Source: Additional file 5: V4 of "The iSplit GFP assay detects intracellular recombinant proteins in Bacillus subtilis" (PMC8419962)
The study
The authors set up a split GFP assay inside living Bacillus subtilis. The target enzyme, E. coli β-glucuronidase, carries the eleventh GFP strand (GUS11); a second plasmid makes the non-fluorescent detector GFP1-10. Green fluorescence requires the two parts to assemble. GUS11 production is varied by changing the spacer (4–12 nucleotides) between the ribosome binding site and the gene.

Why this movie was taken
It shows the 8-nucleotide-spacer strain (DB430 with pBS-8nt-GUS11 and pHT01-iSplitGFP); companion movies show a 4-nucleotide strain, an empty-vector control and a full-length sfGFP control. Single panel, three channels merged: phase contrast (gray, cells), GFP filter (green, assembled GUS11 plus detector), propidium iodide (red, dead cells). One microfluidic chamber (about 80 × 90 µm, 0.7 µm high, restricting cells to a monolayer), fed with enriched LB, 1 mM IPTG and 1 µM propidium iodide at 30 °C. One frame per 10 min; printed clock 00:00 to 17:40 hh:mm. Scale bar 10 µm.

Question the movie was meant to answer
How do cells grow and look over time, how is the green signal distributed within and between cells, and do cells die?

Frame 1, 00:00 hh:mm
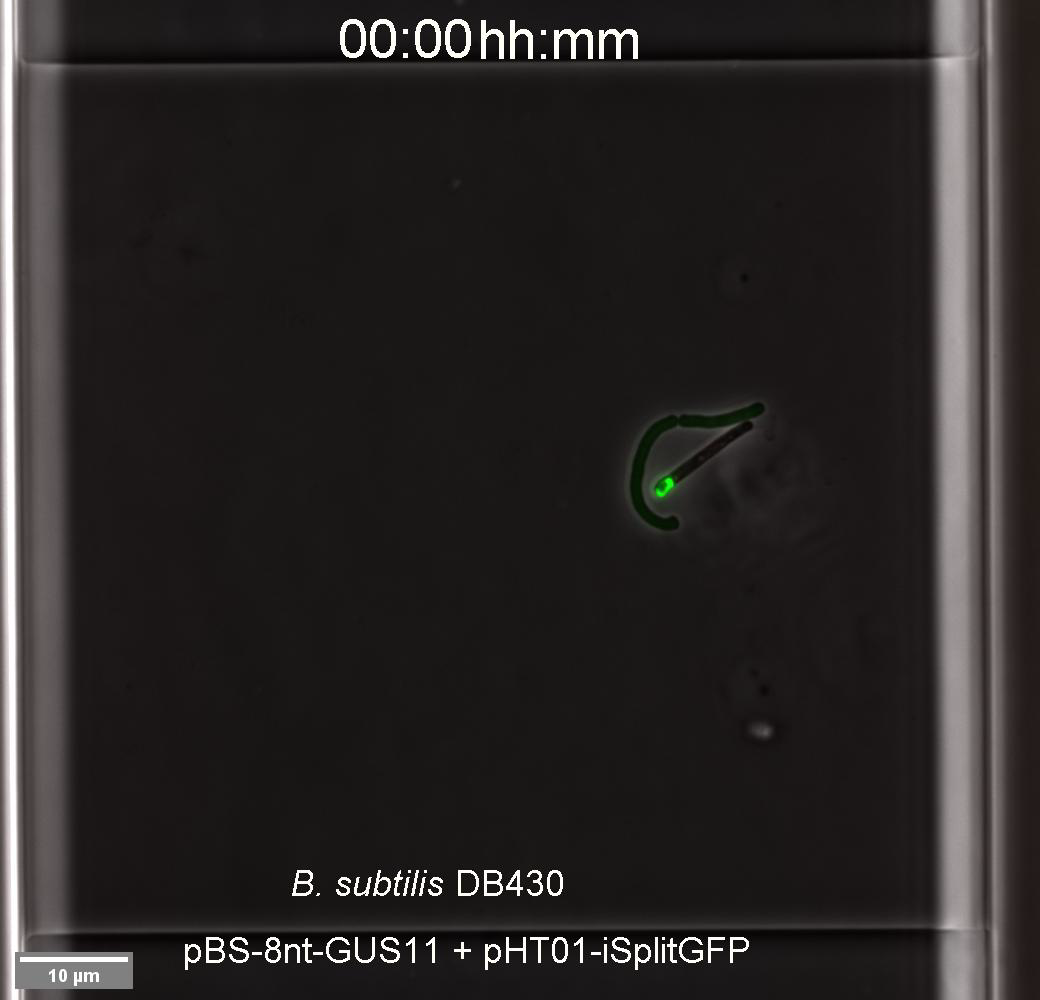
Each *B. subtilis* cell here carries two plasmids: one makes the enzyme GUS tagged with the eleventh GFP strand (GUS11), the other makes the dark detector GFP1-10. When tag and detector meet in the cytoplasm, they complete the GFP barrel and a chromophore matures, so fluorescence reports assembled complex, not all GUS11 made. GUS11 is probably made constantly, since the related spacer-series plasmids use a strong constitutive promoter (PMC7392706). IPTG probably induces the detector, since pHT01 vectors usually carry an IPTG-responsive promoter. Propidium iodide enters only cells with breached membranes and binds their nucleic acids. With fresh medium and a monolayer, the chamber lets us follow how spacer-driven production affects growth, protein location and survival by lineage.

The founders already differ. A bent filament, jointed at a constriction into segments of roughly 8 and 12 µm, carries weak, even GFP signal, consistent with soluble complex spread through the cytoplasm. These segments are long for *B. subtilis*, so division may be delayed, or septa may be hidden in this contrast. Beside it, a straight rod of about 9 µm concentrates intense GFP signal at one pole, while the rest shows almost no GFP. Its polar mass may be aggregated GUS11 with detector bound mainly at the surface. It shows no propidium iodide above background, so its envelope still appears closed to the dye; a single frame cannot tell whether it can grow.

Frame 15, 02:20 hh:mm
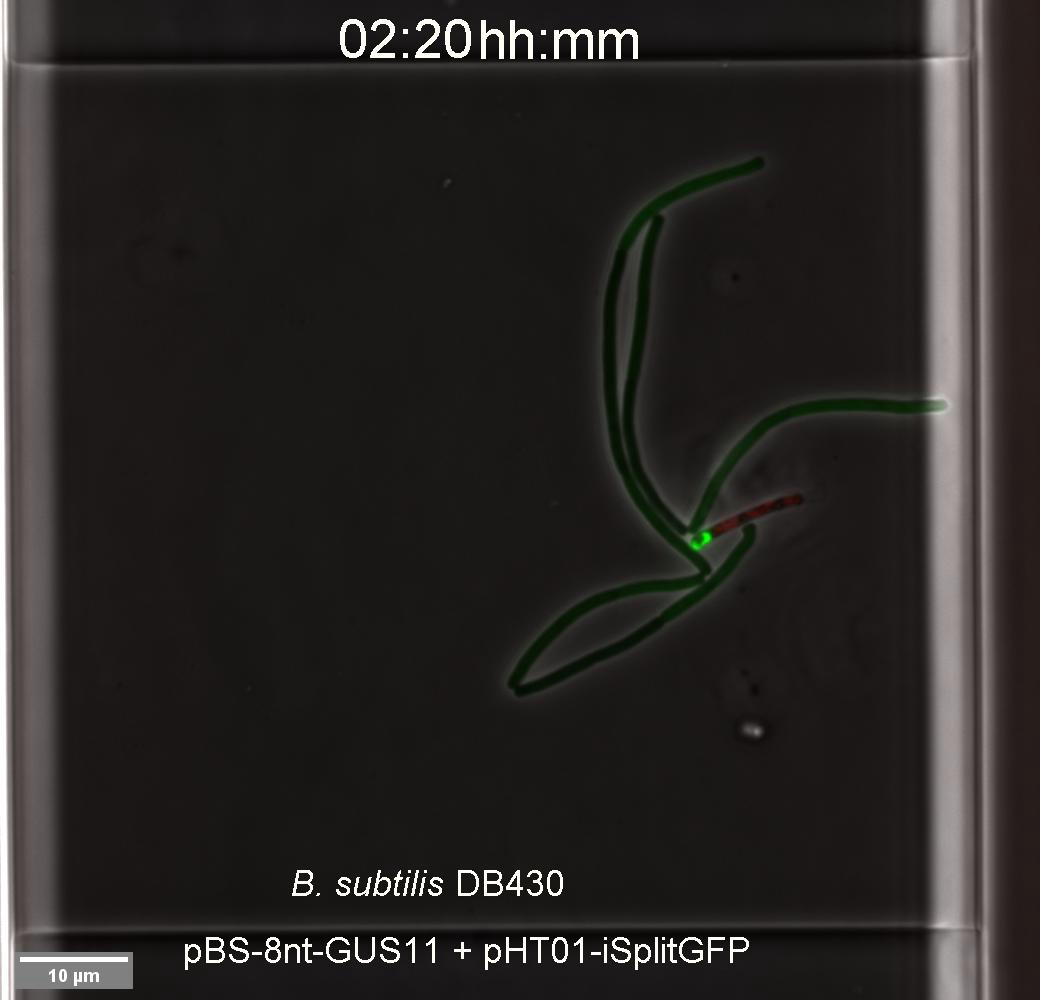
The bent founder is growing fast: its filaments lengthen from about 20 to 155 µm in total, nearly three doublings at about 50 min each. Its two segments part early and slide past each other, then bend at sharp hinges as growth pushes against attached ends. Cells are probably dividing but remaining chained. Abrupt GFP steps along the filaments support this, most clearly where a brighter end stretch meets a dimmer one, because septa would stop cytoplasmic mixing. The joined cells may therefore already differ in GUS11 or detector supply. GFP stays diffuse and brightens modestly, so complex assembly at least keeps pace with dilution by growth.

The straight rod never elongates and is only pushed and turned by its neighbours. Propidium iodide enters it abruptly between 01:40 and 01:50, then holds steady, so its envelope failed quickly after at least 100 min without growth. Its polar GFP mass persists despite this, which favours an insoluble aggregate, although whether that aggregate caused death remains open.

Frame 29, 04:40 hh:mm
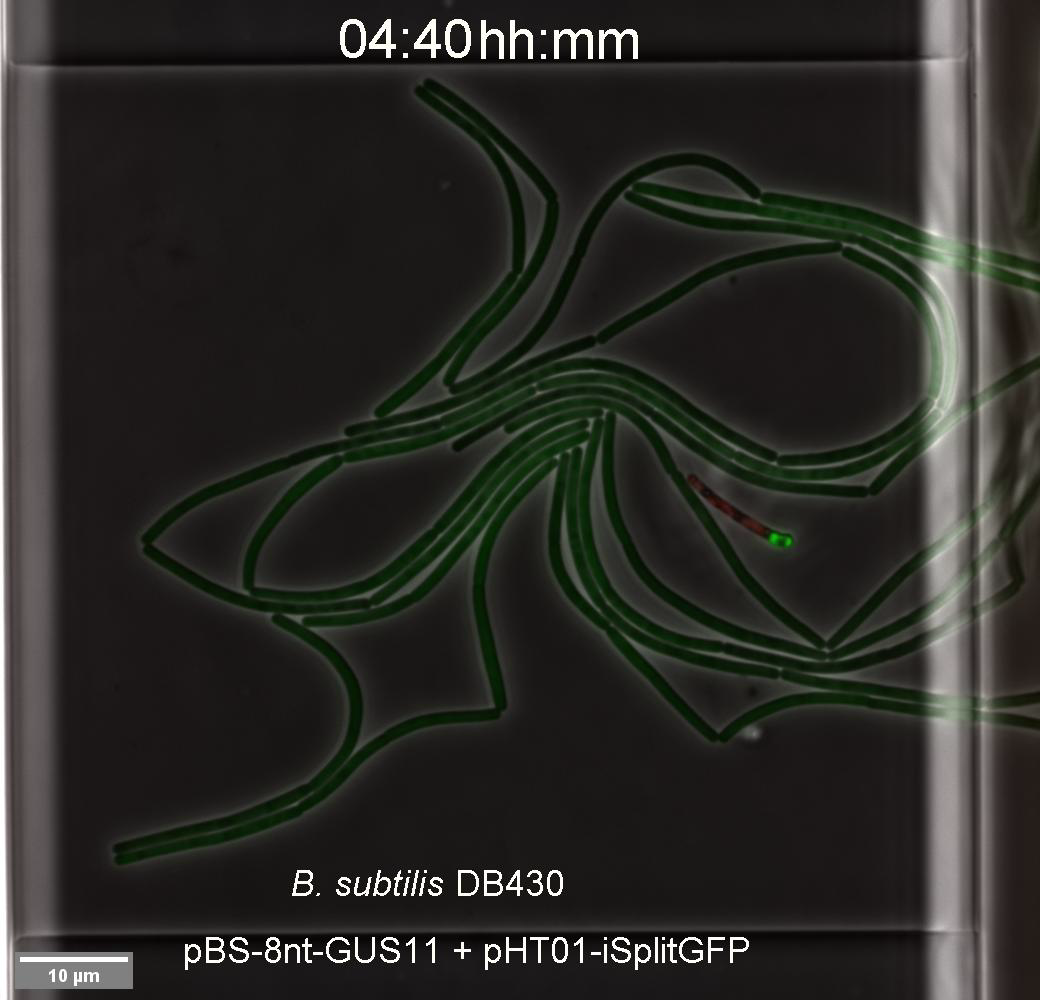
The healthy lineage keeps growing near its earlier pace. Its filaments go from about 155 µm to 0.8-1 mm inside the chamber, around 55 min per doubling, and true growth is faster because chains now extend out past one side. Constrictions and gaps now punctuate the filaments, strengthening the view that they are chains of divided cells. Daughters stay attached at their poles, so elongation folds the chains at these joints. Some joints part, and the freed lengths slide into parallel bundles. Stretches between visible joints often exceed 10 µm, so division may lag growth or septa may be hidden.

GFP remains diffuse, without polar masses in growing cells, so complex assembly roughly balances dilution. The brighter end lineage stays brighter as it multiplies, suggesting inherited differences, perhaps in plasmid copy number or expression.

No new cell takes up propidium iodide. The dead rod keeps its GFP-bright pole for over two more hours, which again favours an insoluble deposit, but the mass loses roughly 40% of its GFP signal. A dead cell cannot resupply complex, so bleaching or slow loss is no longer hidden by synthesis.

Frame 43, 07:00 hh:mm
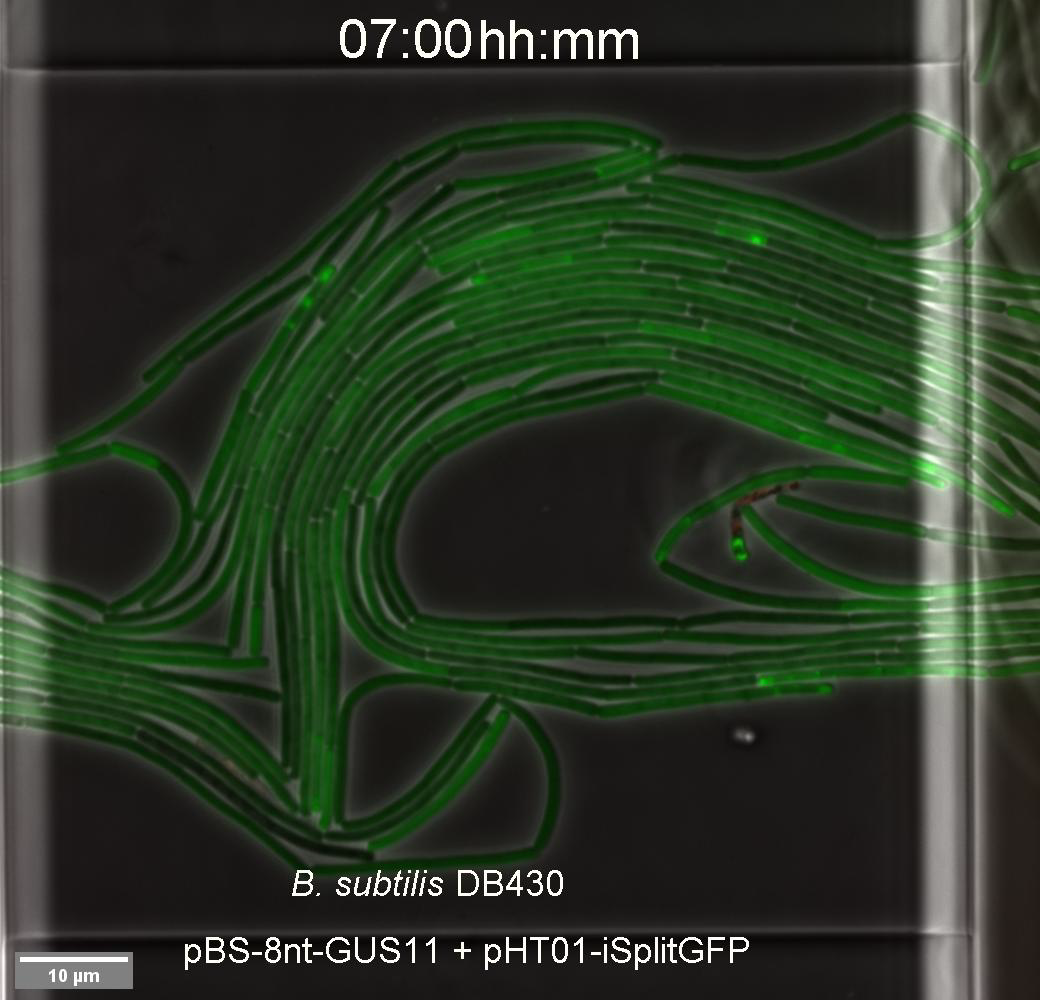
Complex assembly now outpaces dilution, and GUS11 is probably starting to overload folding in a few cells. GFP rises modestly at first, then clearly between 06:10 and 07:00, including in loosely packed chains, so overlapping glow from crowded neighbours is not the whole cause. Faster synthesis or slower growth could explain it; growth rate is hard to judge because chains now leave both sides. Compact GFP foci begin as faint spots around 06:10 in a cell at the bundle's outer edge and are distinct by 06:40 in a minority of cells, several near cell ends. These are probably aggregates pushed out of nucleoid-occupied space, as reported for protein aggregates in *B. subtilis* (PMC10536567). Neighbouring cells along one chain differ sharply in brightness, so supply still varies from cell to cell.

One chained cell takes up propidium iodide at 06:10 while still filled with diffuse GFP. By 06:20 it has lost most of that GFP, and by 06:40 it is a faint ghost, having probably lysed and released soluble complex. It shows no clear focus beforehand, so visible aggregation may not be needed for death. By contrast, the dead founder, bent by growing neighbours, keeps its GFP-bright pole, which strengthens the insoluble-aggregate reading.

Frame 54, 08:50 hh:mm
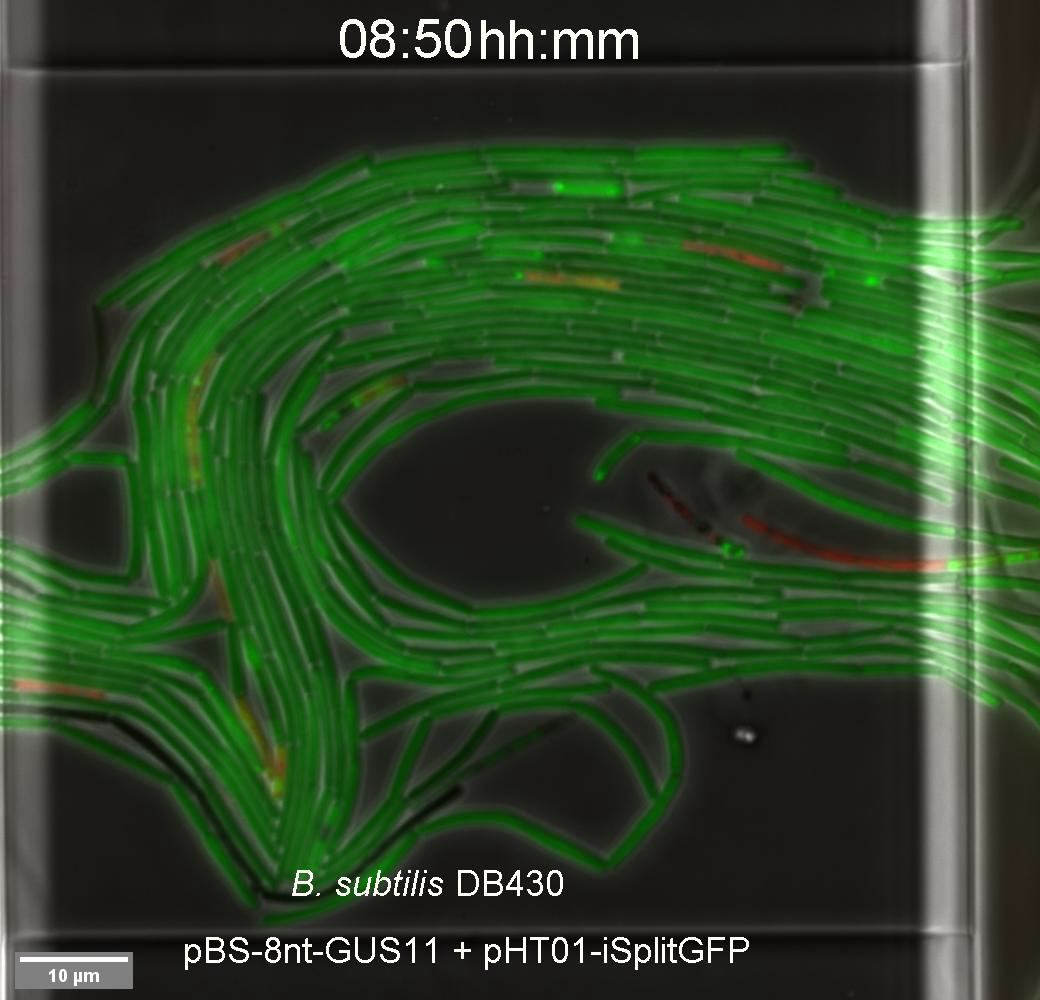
The population stops expanding while GFP complex assembly continues. A dead cell in the upper bundle is carried about 4 µm every 10 min until 08:00, then 1 µm or less, and by 08:30 most of the chamber barely moves. Diffuse GFP keeps rising, fastest during this pause. Reduced dilution, plus continued synthesis or chromophore maturation, would explain this. Expression burden or envelope stress may slow growth, but a halt within about 20 min across many chains could also mean a shared cause, such as a packed outlet or local nutrient shortage. One lower chain stays nearly free of GFP and propidium iodide, possibly through plasmid loss or weak expression.

Death comes as a burst of separate cells: five show clear propidium iodide by 07:30, and about ten have by 08:40. Many retain diffuse GFP at first. The long cell beside the dead founder carries both signals, then loses most GFP by 08:30, so soluble complex probably leaks out or degrades slowly, unlike in the earlier ghost. One upper-bundle cell dies at 07:40 and collapses by 08:20, leaving a gap. A cell on the bundle's outer edge develops several foci before dying, and these later fade. Another keeps its bright focus throughout without propidium iodide, so a focus does not mean imminent death.

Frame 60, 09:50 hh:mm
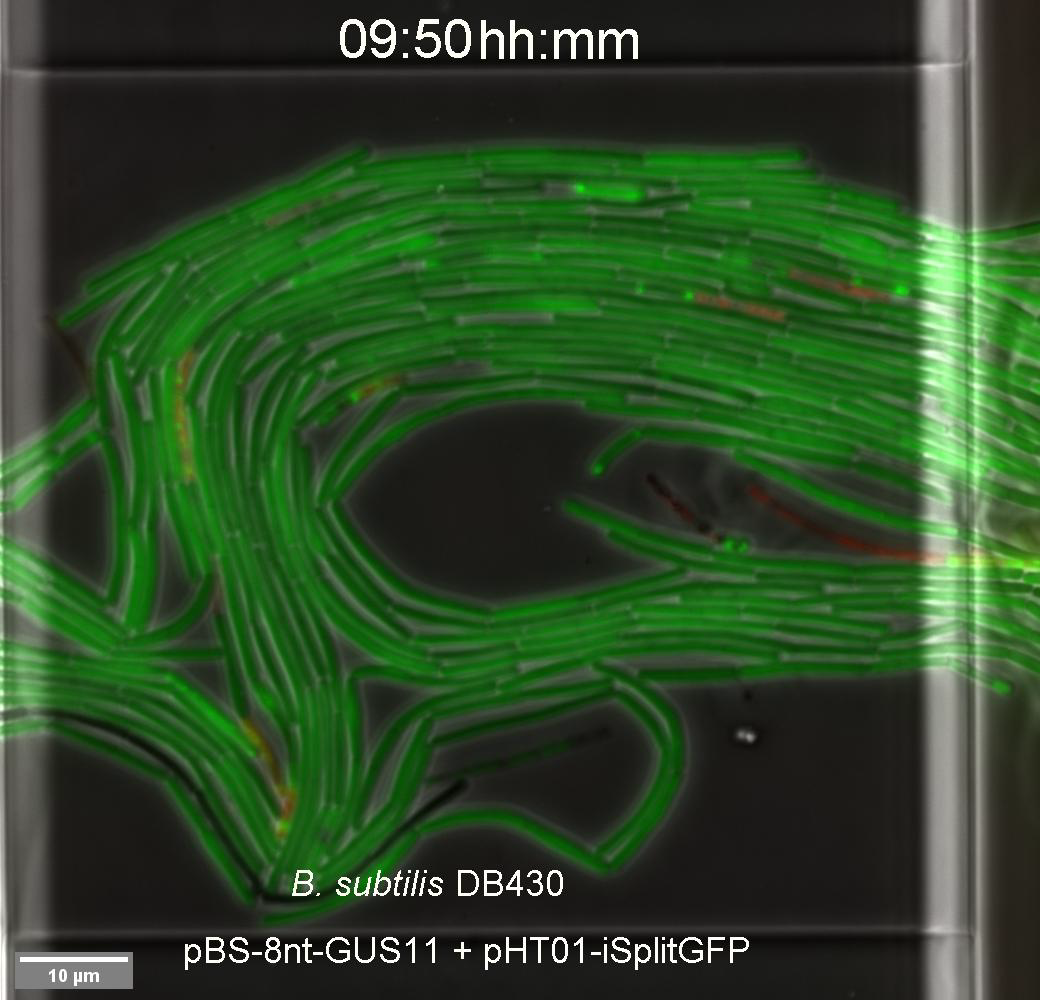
The paused population starts exporting biomass again. In the upper bundle, a dead cell that had crept less than 1 µm per 10 min is carried 2-3 µm per 10 min from about 09:00, and a second, almost stationary until 08:40, is displaced about 5 µm between 09:10 and 09:20. Over the hour they travel about 15 and 9 µm toward the outlet, while a bright focus-bearing cell near the outer edge shifts only about 2 µm. Neighbouring chains therefore slide past one another, with displacement adding up along each chain. Renewed elongation probably drives this, and the sudden step suggests that a jam at the outlet also gave way. Diffuse GFP, which climbed during the pause, now changes little, so complex assembly roughly keeps pace with renewed dilution.

The inner of those two dead cells separates two GFP pools: between 09:10 and 09:20 it loses much of its diffuse GFP, while a compact focus at its end travels with it and persists. Soluble complex probably leaks or is degraded, whereas the focus behaves like an insoluble aggregate, as in the founder.

Propidium iodide fades in several older corpses, probably as nucleic acids are degraded or escape, so it undercounts past deaths. I see no clear new death inside the chamber. The GFP-poor lower chain hardly advances at its free tip, so it may not be growing.

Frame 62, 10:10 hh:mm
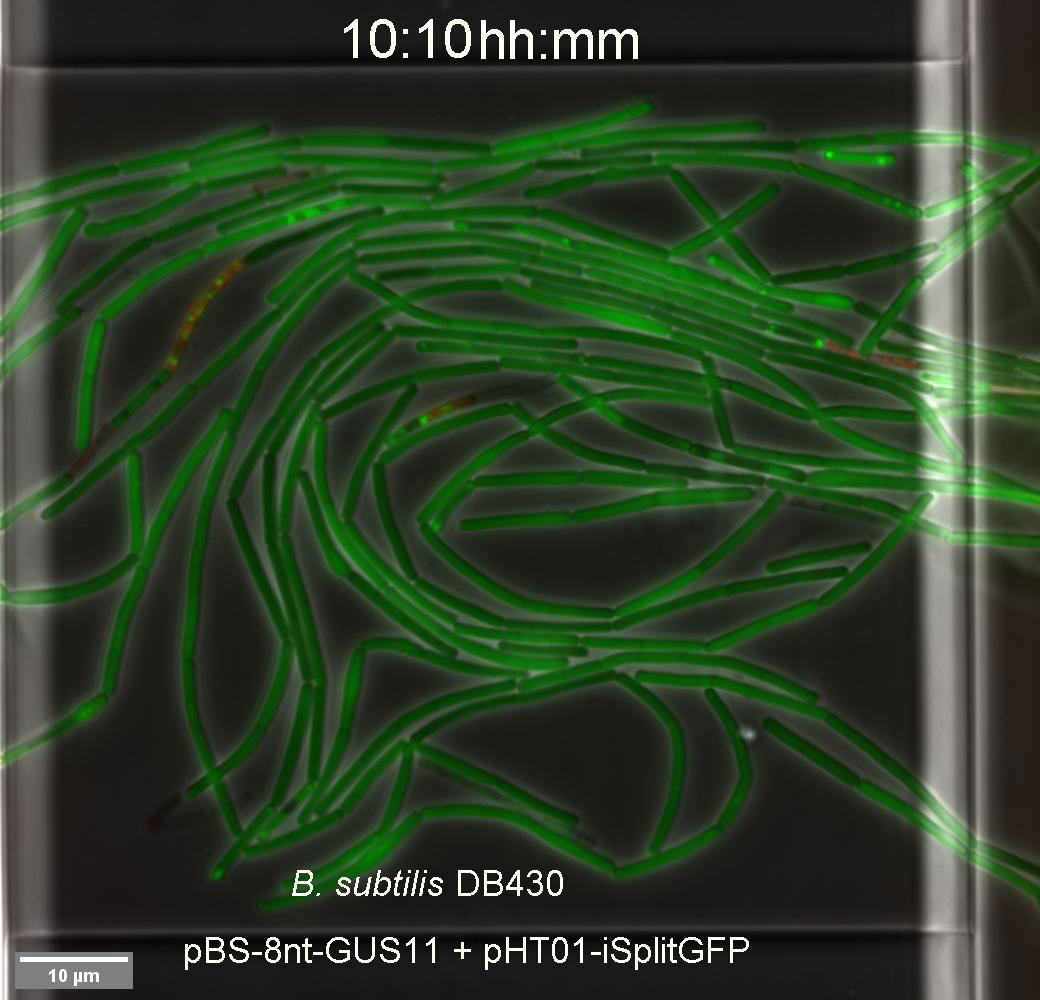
The population loses biomass by being pulled or flushed out, too fast for growth or lysis to explain. By 10:00 much of the mass outside the outlet is gone, along with the long propidium iodide-positive cell beside the dead founder. By 10:10 the packed bundle has unravelled into loose, hinged, crossing chains. Flow probably dragged on protruding chains, breaking them at division joints, or a blockage cleared. No wave of propidium iodide accompanies the loss. The founder corpse and darkest lower chain also disappear, probably swept away.

Most remaining cells keep even GFP but look about a quarter dimmer once separated. Twenty minutes of dilution is unlikely to explain all of this, so overlapping glow probably inflated GFP in the packed bundle.

Aggregates survive the disruption: a corpse carried toward the outlet keeps its terminal focus, and another retains speckled GFP. A bright short cell near the outlet, probably the focus-bearing outer cell carried about 20 µm, now shows foci near both ends and still excludes propidium iodide. In a central chain, faint dark gaps begin to interrupt otherwise even GFP, again without propidium iodide.

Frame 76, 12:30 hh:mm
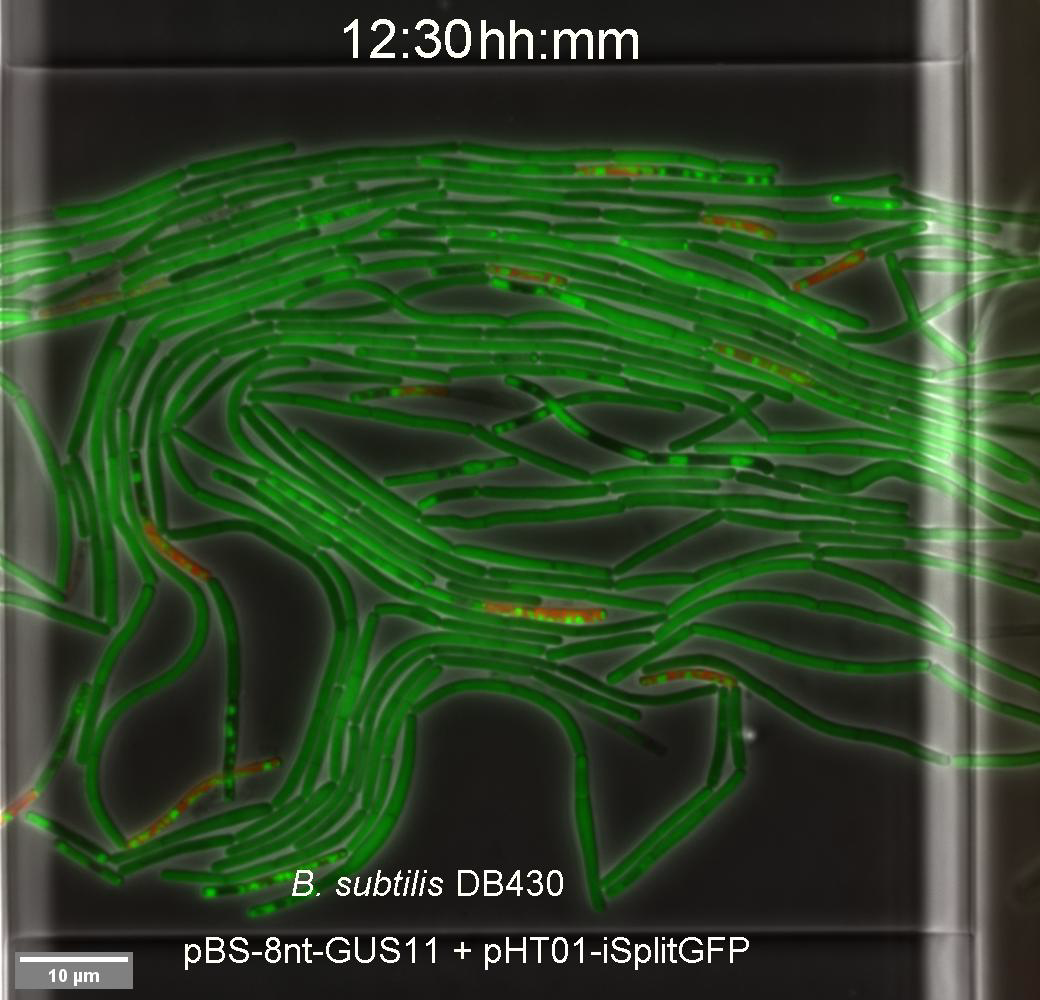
Growth is slowing as protein-handling failure and death spread across many separate chains. Living chains repack the chamber, but from 11:40 corpses embedded in different bundles are carried only about 1-4 µm in 50 min, and movement drops further after about 12:10, so elongation has probably slowed.

More cells lose even GFP, which resolves into bright patches separated by dark gaps. This probably reflects aggregates lodged between nucleoids plus loss of soluble complex. The central chain is clearly patchy by 10:20-10:50, and its patches then stay almost fixed without propidium iodide, so it may have stalled with its envelope still intact. Near the outlet, two evenly filled cells turn patchy within 10 min, between 10:50 and 11:00.

A second burst of death begins at 11:00, and about a dozen cells show propidium iodide together by 12:00. Several start differently: upper cells near the outlet and one in the lower bundle show propidium iodide over fairly even GFP, then redden as GFP shrinks to patches. Clumping may thus precede envelope failure or become visible only afterward, as soluble complex leaves.

The bright cell with foci at both ends excludes propidium iodide but stays about 6 µm long, so it appears growth-arrested. Most neighbours retain diffuse GFP.

